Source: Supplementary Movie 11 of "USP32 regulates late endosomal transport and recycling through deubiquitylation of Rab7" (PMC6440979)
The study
The authors ask how adding and removing ubiquitin affects the endosomal system in human cells. They study a deubiquitylating enzyme, USP32, and the small GTPase Rab7, which sits on late endosomes, using siRNA depletion, mutants and live imaging.

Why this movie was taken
It is one of a set comparing cells with normal or mutant Rab7, with or without USP32 depletion. Here, live MelJuSo (human melanoma) cells stably express GFP-Rab7-2KR (green), a Rab7 in which two C-terminal lysines (K191 and K194) are changed to arginine so that ubiquitin cannot be attached there. The cells received control siRNA (siCtrl), so USP32 is not depleted. Lysotracker DeepRed (magenta) labels acidic compartments; overlap of green and magenta looks white. Single-panel confocal time-lapse, 5 s per frame, 50 frames (about 4 min), played at 10 frames per second. Dashed white lines mark cell boundaries and nuclei as drawn at t = 0; they do not follow later movement. Scale bar 10 µm. No clock is printed.

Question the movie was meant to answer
Where in the cell are the GFP-Rab7-2KR and Lysotracker-labelled vesicles, and how do they move over time?

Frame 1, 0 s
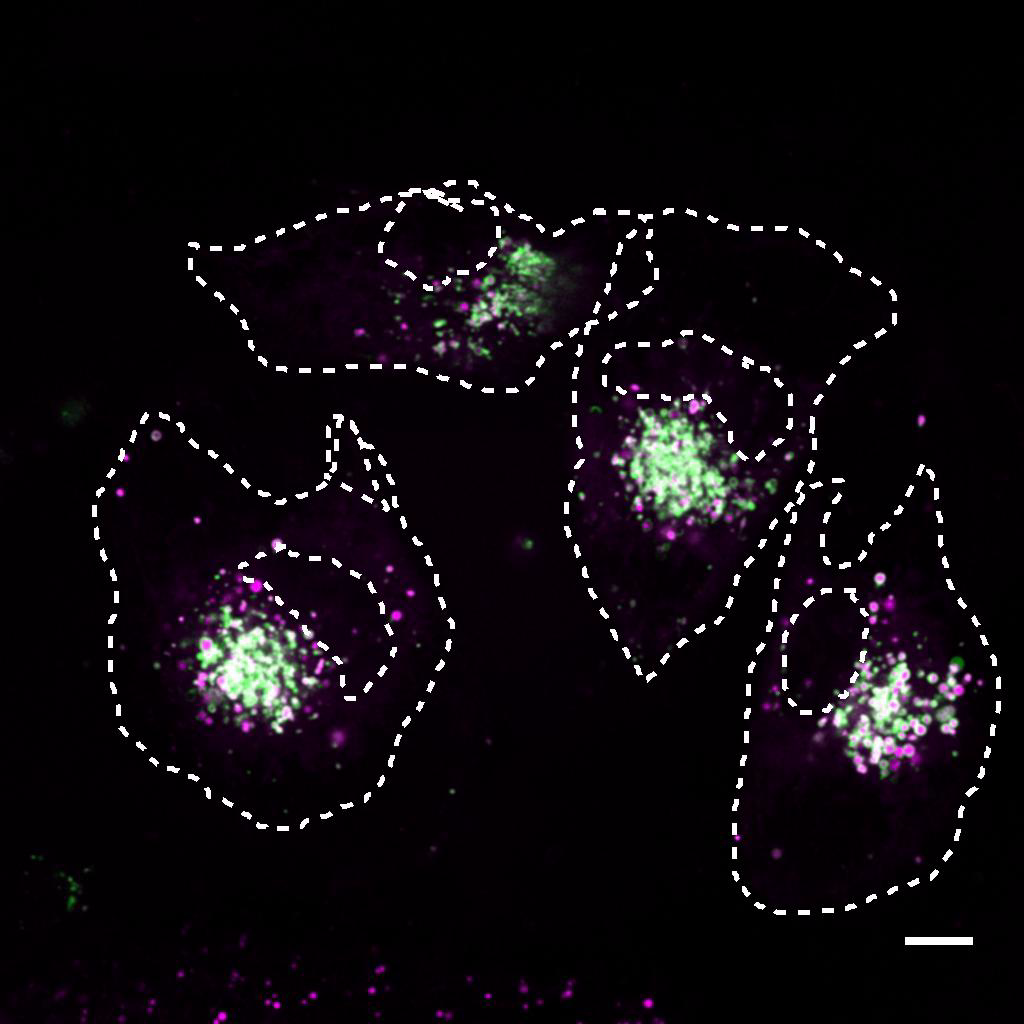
In these melanoma cells, late endosomes and lysosomes form an acidic, degradative network. From other work, GTP-loaded Rab7 sits on their limiting membrane and recruits effectors: RILP, with ORP1L, engages dynein, which pulls vesicles along microtubules toward the perinuclear organizing centre, while others such as FYCO1 link to kinesin for outward travel. A vesicle's position therefore reflects the balance of these links. Rab7-2KR cannot accept ubiquitin at K191 or K194; with USP32 still present, the movie asks where vesicles carrying this mutant settle and how they move.

At the start, each of the four outlined cells holds most of its Rab7-2KR vesicles in one dense cloud beside the nucleus, nestled against the indented side in two of them, with few in the outer cytoplasm. This suggests that inward transport or retention dominates, though one frame cannot show motion. Many clustered vesicles carry both labels, and in the lower-right cell Rab7-2KR membranes surround Lysotracker-filled lumens, so the mutant still reaches acidic compartments. The uppermost cell's cluster is looser and poorer in Lysotracker. Scattered Lysotracker-only vesicles probably carry little Rab7-2KR; those at the lower edge of the field probably belong to a cell expressing little of it. Whether 2KR alters this layout requires the wild-type comparison.

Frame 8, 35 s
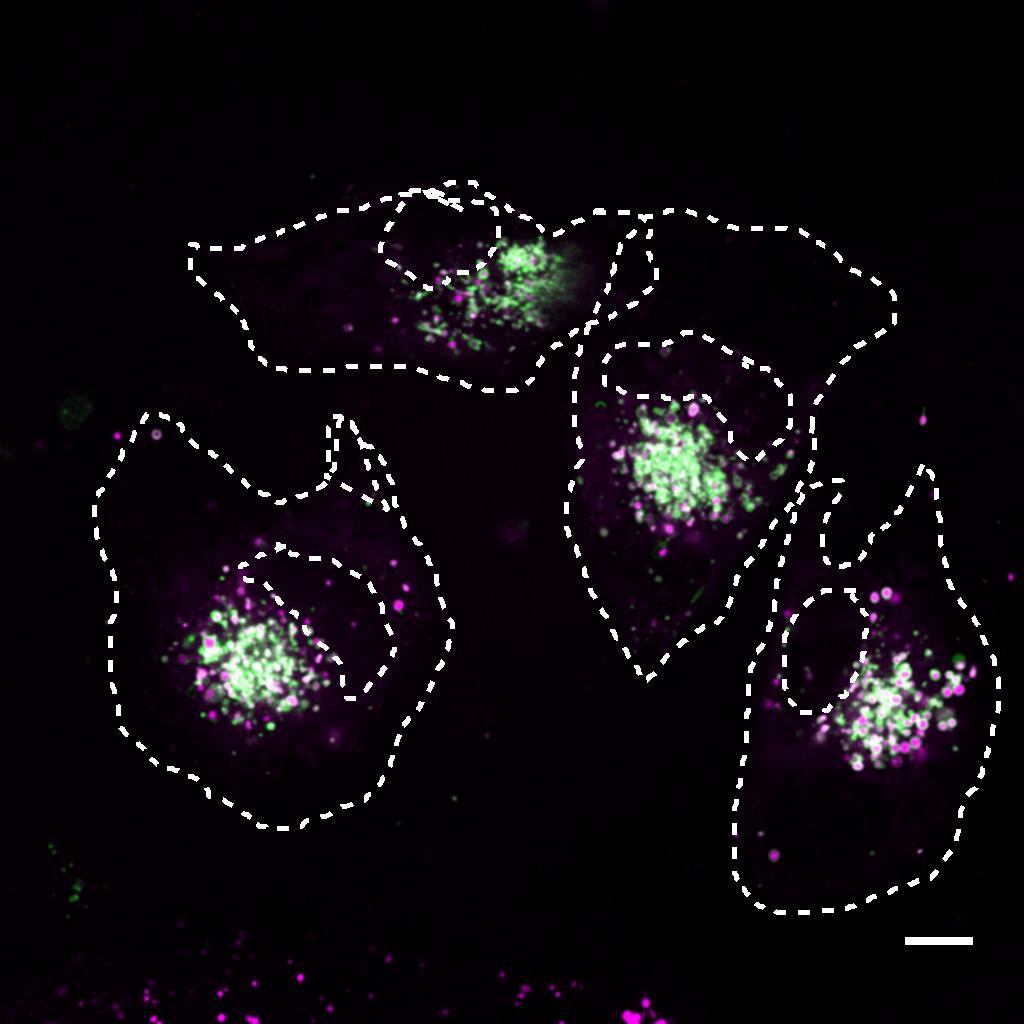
The perinuclear clouds behave as stable reservoirs: vesicles rearrange locally, but over 35 s no cloud disperses or drains toward the cell edge. In other MelJuSo recordings, too, most acidic vesicles stay confined to this cloud, where an ER-anchored ubiquitin scaffold, RNF26 with SQSTM1, tethers them (PMC4930482). Tethering, dynein linkage or crowding could each hold them here, as could balanced arrivals and departures.

Mobility differs between vesicles. In the lower-right cell, large Rab7-2KR rings around Lysotracker-filled lumens mostly keep their neighbours, while in the uppermost cell smaller vesicles in the looser part of the cluster reshuffle within seconds. In the lower-left cell, a large Lysotracker vesicle beside the nucleus creeps only about 1.5 µm, and a ring near the cell edge hardly moves, so an outlying position does not by itself mean active transport. At one end of that nucleus, an acidic body about 2.5 µm wide and rimmed with Rab7-2KR is sharpest at 10 s and blurred by 35 s without leaving its place; two vesicles at the other end also dim. Loss of focus explains this better than fusion or lost acidity.

In the central cell's outer cytoplasm, a thin Rab7-2KR rod with little Lysotracker, faint at 10 s, is clear from 25 s. It is probably a late-endosomal tubule.

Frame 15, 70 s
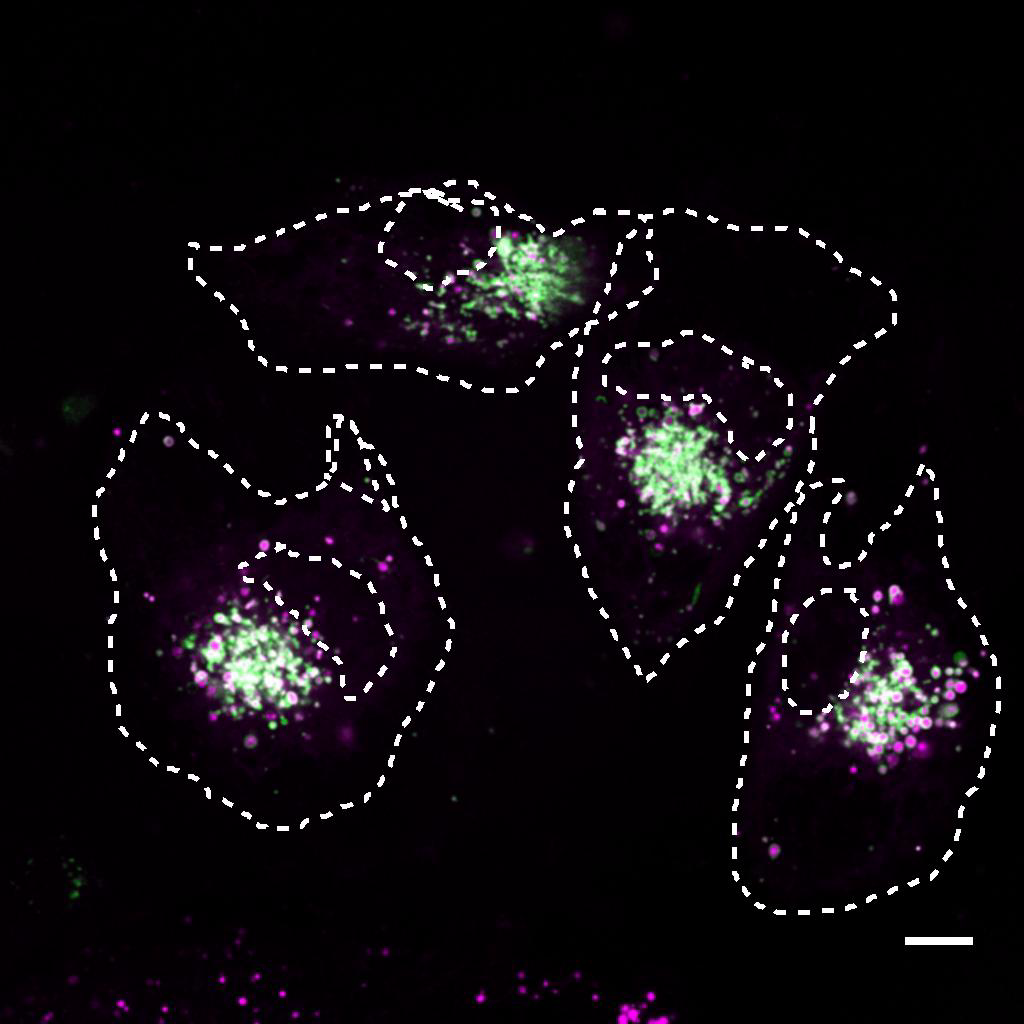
The perinuclear stores persist while single acidic vesicles run around a nucleus outside them. In the lower-left cell, a small Lysotracker vesicle on the far side of the nucleus moves about 3 µm between 50 and 55 s; what is probably the same vesicle lies 8 µm farther along the nuclear margin at 60 s, a run near 1.6 µm/s, and then slows. The larger Lysotracker vesicle beside it shifts about 6 µm over 35 s in the same direction, slowly at first and faster after 60 s. Its earlier "creep" was therefore a slow phase, and intermittent motor engagement along one microtubule route could explain both. A vesicle that had dimmed at the nuclear tip is bright again by 55 s, so it had probably only left focus. The ring near that cell's edge moves about 1.5 µm.

In the uppermost cell, Rab7-2KR structures beside the nucleus fill in by 50–60 s and look more elongated. A focus shift could reveal them, so this is not clear evidence of inward recruitment. At the cluster's edge, a doubly labelled thread about 4 µm long holds its place at 50 and 55 s and is in pieces by 60 s, as a breaking tubule would be, though aligned vesicles remain possible. The central cell's Rab7-2KR rod also persists, up to about 4 µm long at 55 s, which favours a tubule. Small Rab7-2KR vesicles there form a loose file along the nucleus, perhaps on a shared track.

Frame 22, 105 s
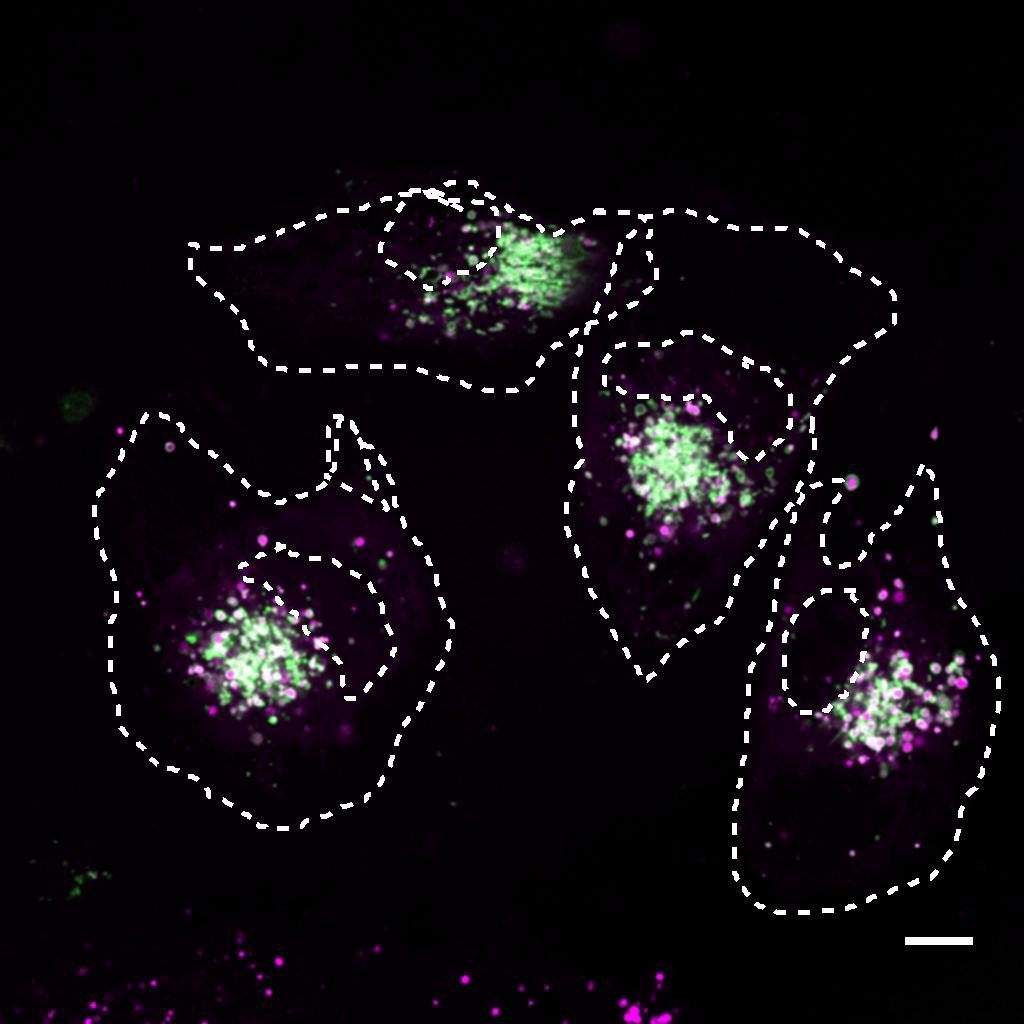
Transport in these cells is stop-and-go: a vesicle can be carried several micrometres within seconds and then park. In the lower-left cell, the Lysotracker-only vesicle skirting the nucleus jumps about 4 µm between 70 and 75 s, leaving a small companion behind, then hardly moves for the next 30 s. That speed, near 0.8 µm/s, fits a motor-driven run on a microtubule that ends when the motors disengage or the vesicle is tethered. A Rab7-2KR-positive vesicle becomes visible near its starting point at 80 s, lingers, then shifts about 2 µm in the same general direction by 105 s, perhaps along the same track. So vesicles carrying the mutant can still move in this way.

The perinuclear clouds persist through these excursions. The streaked Rab7-2KR membranes remain in the uppermost cell, but the central cell's file beside the nucleus has become scattered, weakening my earlier suggestion of one shared track there.

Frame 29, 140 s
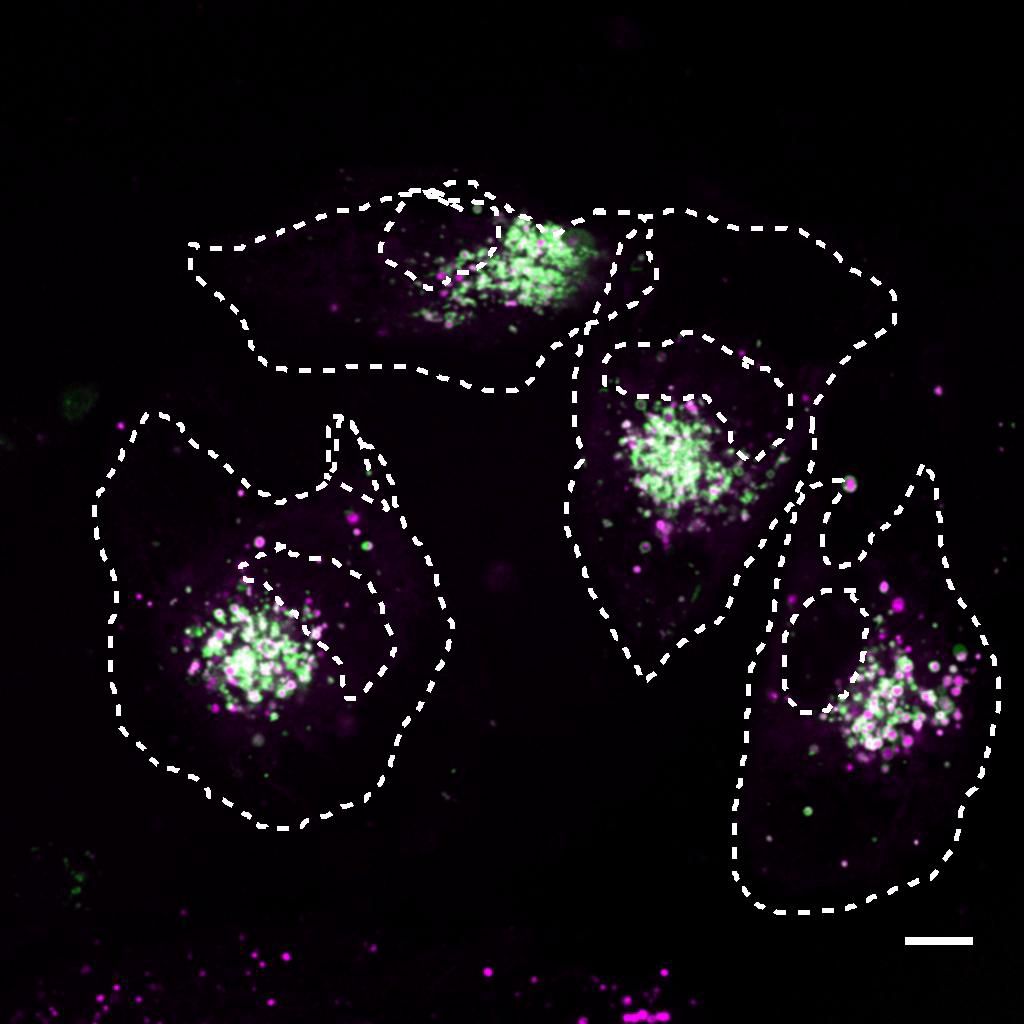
Outward movement is also available to acidic vesicles here, but it takes away single vesicles without draining the clouds. In the central cell, a Lysotracker-rich vesicle just outside the cloud barely moves until about 120 s, then travels roughly 5 µm toward the cell edge by 140 s, while a Rab7-2KR ring beside it stays put. This steady drift, near 0.25 µm/s, probably reflects kinesin-driven transport with pauses; a neighbour's immobility argues against whole-cell drift. In the lower-left cell, the parked Lysotracker vesicle, its small companion and the Rab7-2KR vesicle draw close together by 125 s and all shift about 3.5–6 µm onward by 140 s, which supports a shared route. A Rab7-2KR vesicle comes into view in the sparse outer cytoplasm of the lower-right cell at 135 s, but its origin is unclear.

The uppermost cell's streaks resolve into rounder, grainier membranes, so any tubules there are short-lived or were moving vesicles. The central cell's Rab7-2KR rod, by contrast, keeps its place and slant, so elongated Rab7-2KR structures can last for minutes. At the outer edge of the uppermost cluster, a dim Rab7-2KR body about 3.5 µm wide, faintly visible since about 50 s, becomes distinct, with only a spot of Lysotracker. It could be a weakly acidic late endosome.

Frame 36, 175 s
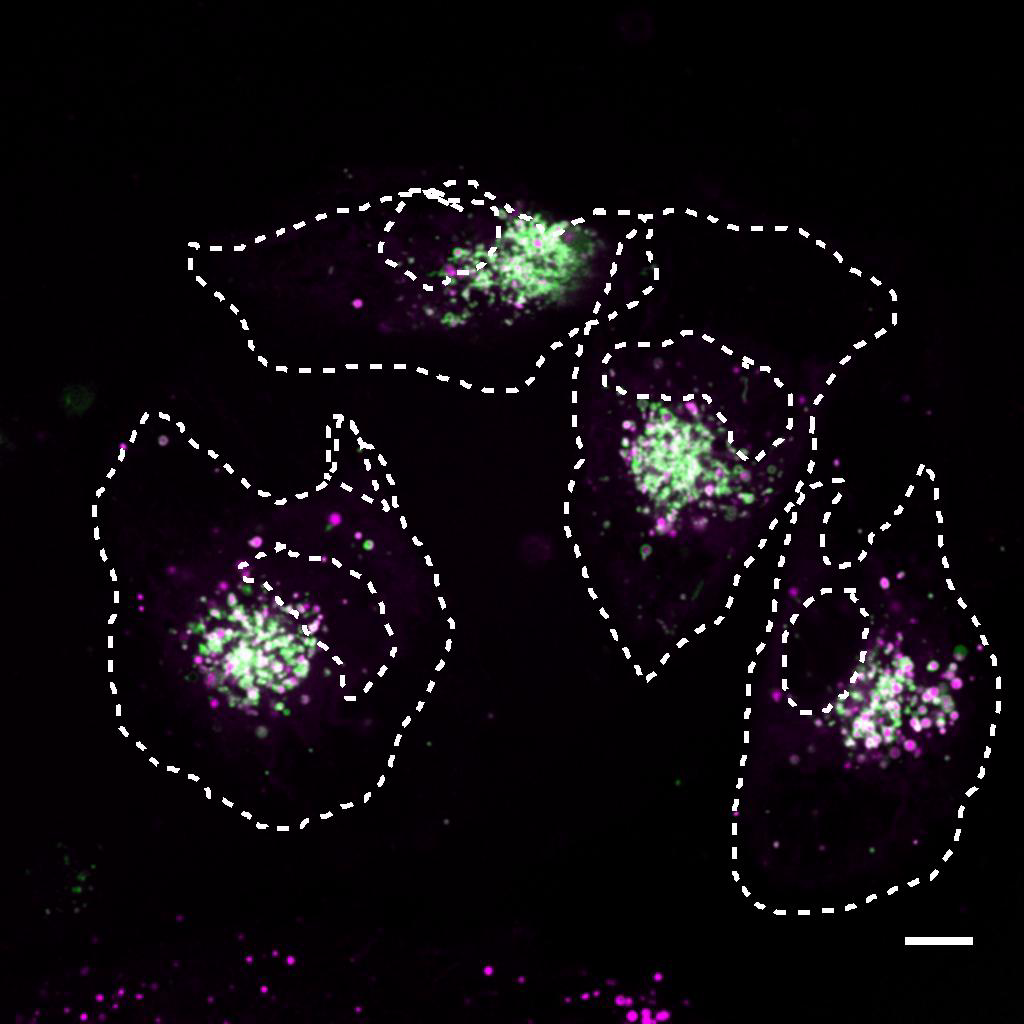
Acidic vesicles in these cells now travel inward as well as outward. In the uppermost cell, a lone Lysotracker vesicle in the sparse cytoplasm moves about 3 µm toward the perinuclear cloud between 140 and 160 s, then parks well short of it. Dynein could power such a run; its brightening may simply be a return to focus. In the central cell, the outbound Lysotracker vesicle continues another 2–3 µm toward the cell edge until 160 s and is then lost, probably out of the focal plane, while the nearby Rab7-2KR ring barely moves.

Rab7-2KR-rich vesicles take part too. Below the lower-left cell's cloud, a small one with little Lysotracker steps about 4 µm back to the cloud's margin between 170 and 175 s, though whether it joins is unclear. The Lysotracker vesicle on the far side of that nucleus creeps about 2.5 µm while its Rab7-2KR neighbour stays put, so vesicles on one apparent route still move independently. The lower-right cell's outlying Rab7-2KR vesicle hardly moves, dims, and is nearly gone by 175 s; it was a parked vesicle passing through focus.

In the central cell, a thin Rab7-2KR thread 3–4 µm long, with a Lysotracker spot at one end at 165 s, appears over the nuclear region and remains at 175 s. It is probably a tubule drawn from an acidic endosome. All four clouds persist.

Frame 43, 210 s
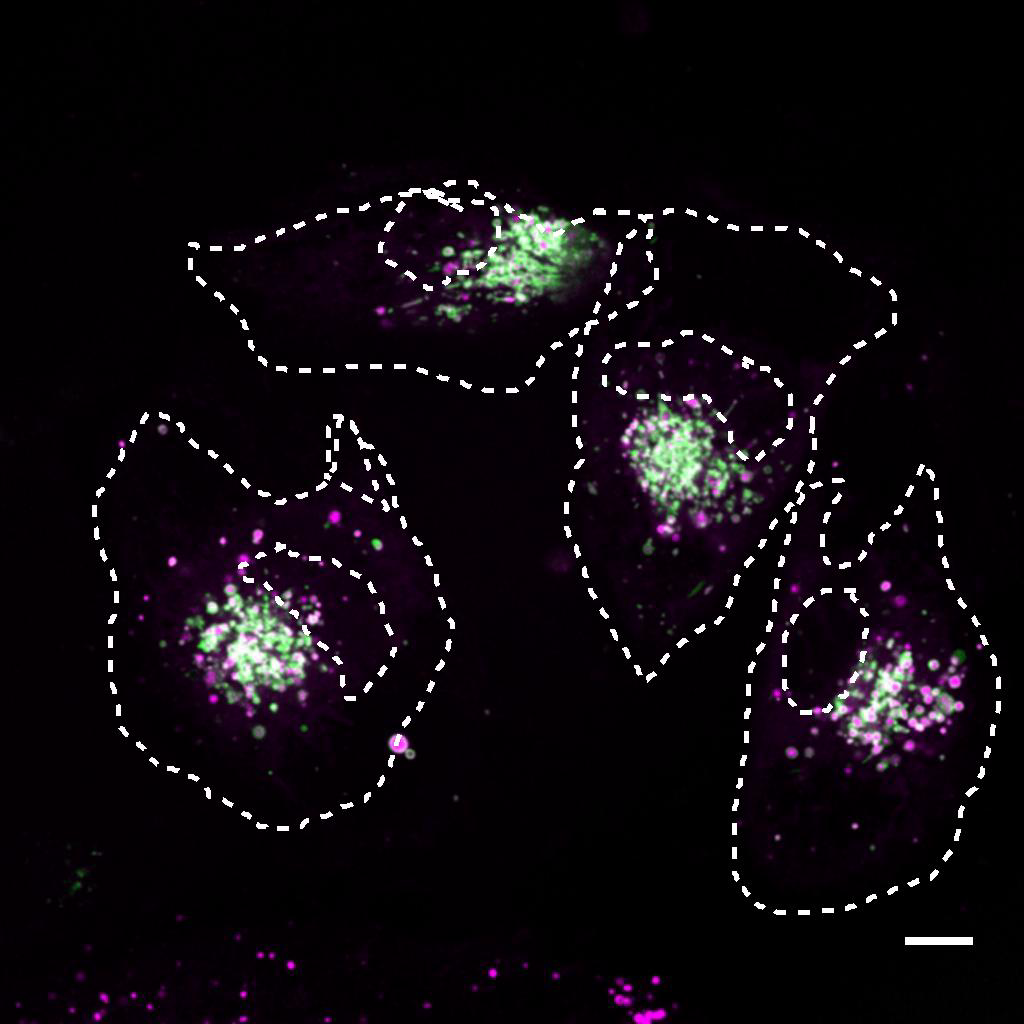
Even a large acidic organelle can travel to the periphery in these cells, while the perinuclear clouds stay in place. In the lower-left cell, a Lysotracker-rich body about 2.5 µm wide, rimmed with Rab7-2KR, comes into focus beyond the nucleus at 180 s and moves about 6 µm outward by 200 s, fastest between 185 and 190 s (near 0.5 µm/s). It then slows sharply at the marked cell edge. A smaller, Rab7-2KR-ringed companion stays beside it, so the pair is probably tethered or carried together by plus-end motors. It is probably the body seen at this end of the nucleus in the first 30 s, also with a small companion, because a blurred glow lingered within about 2 µm of that place in between. It therefore seems to have sat outside the cloud, above or below the focal plane, before leaving; an object drifting over the cell is less likely but not excluded.

Below the same cloud, the small Rab7-2KR-rich vesicle moves outward again, about 4.5 µm between 175 and 200 s, so a vesicle carrying the mutant can shuttle both ways. In the uppermost cell, the lone Lysotracker vesicle dims but stays traceable, and resumes inward travel, about 4 µm between 190 and 210 s. Streaked Rab7-2KR membranes return there. The central cell's thread beside its cloud also persists, so tubules are likely, even if vesicle motion during scanning produces some streaks.

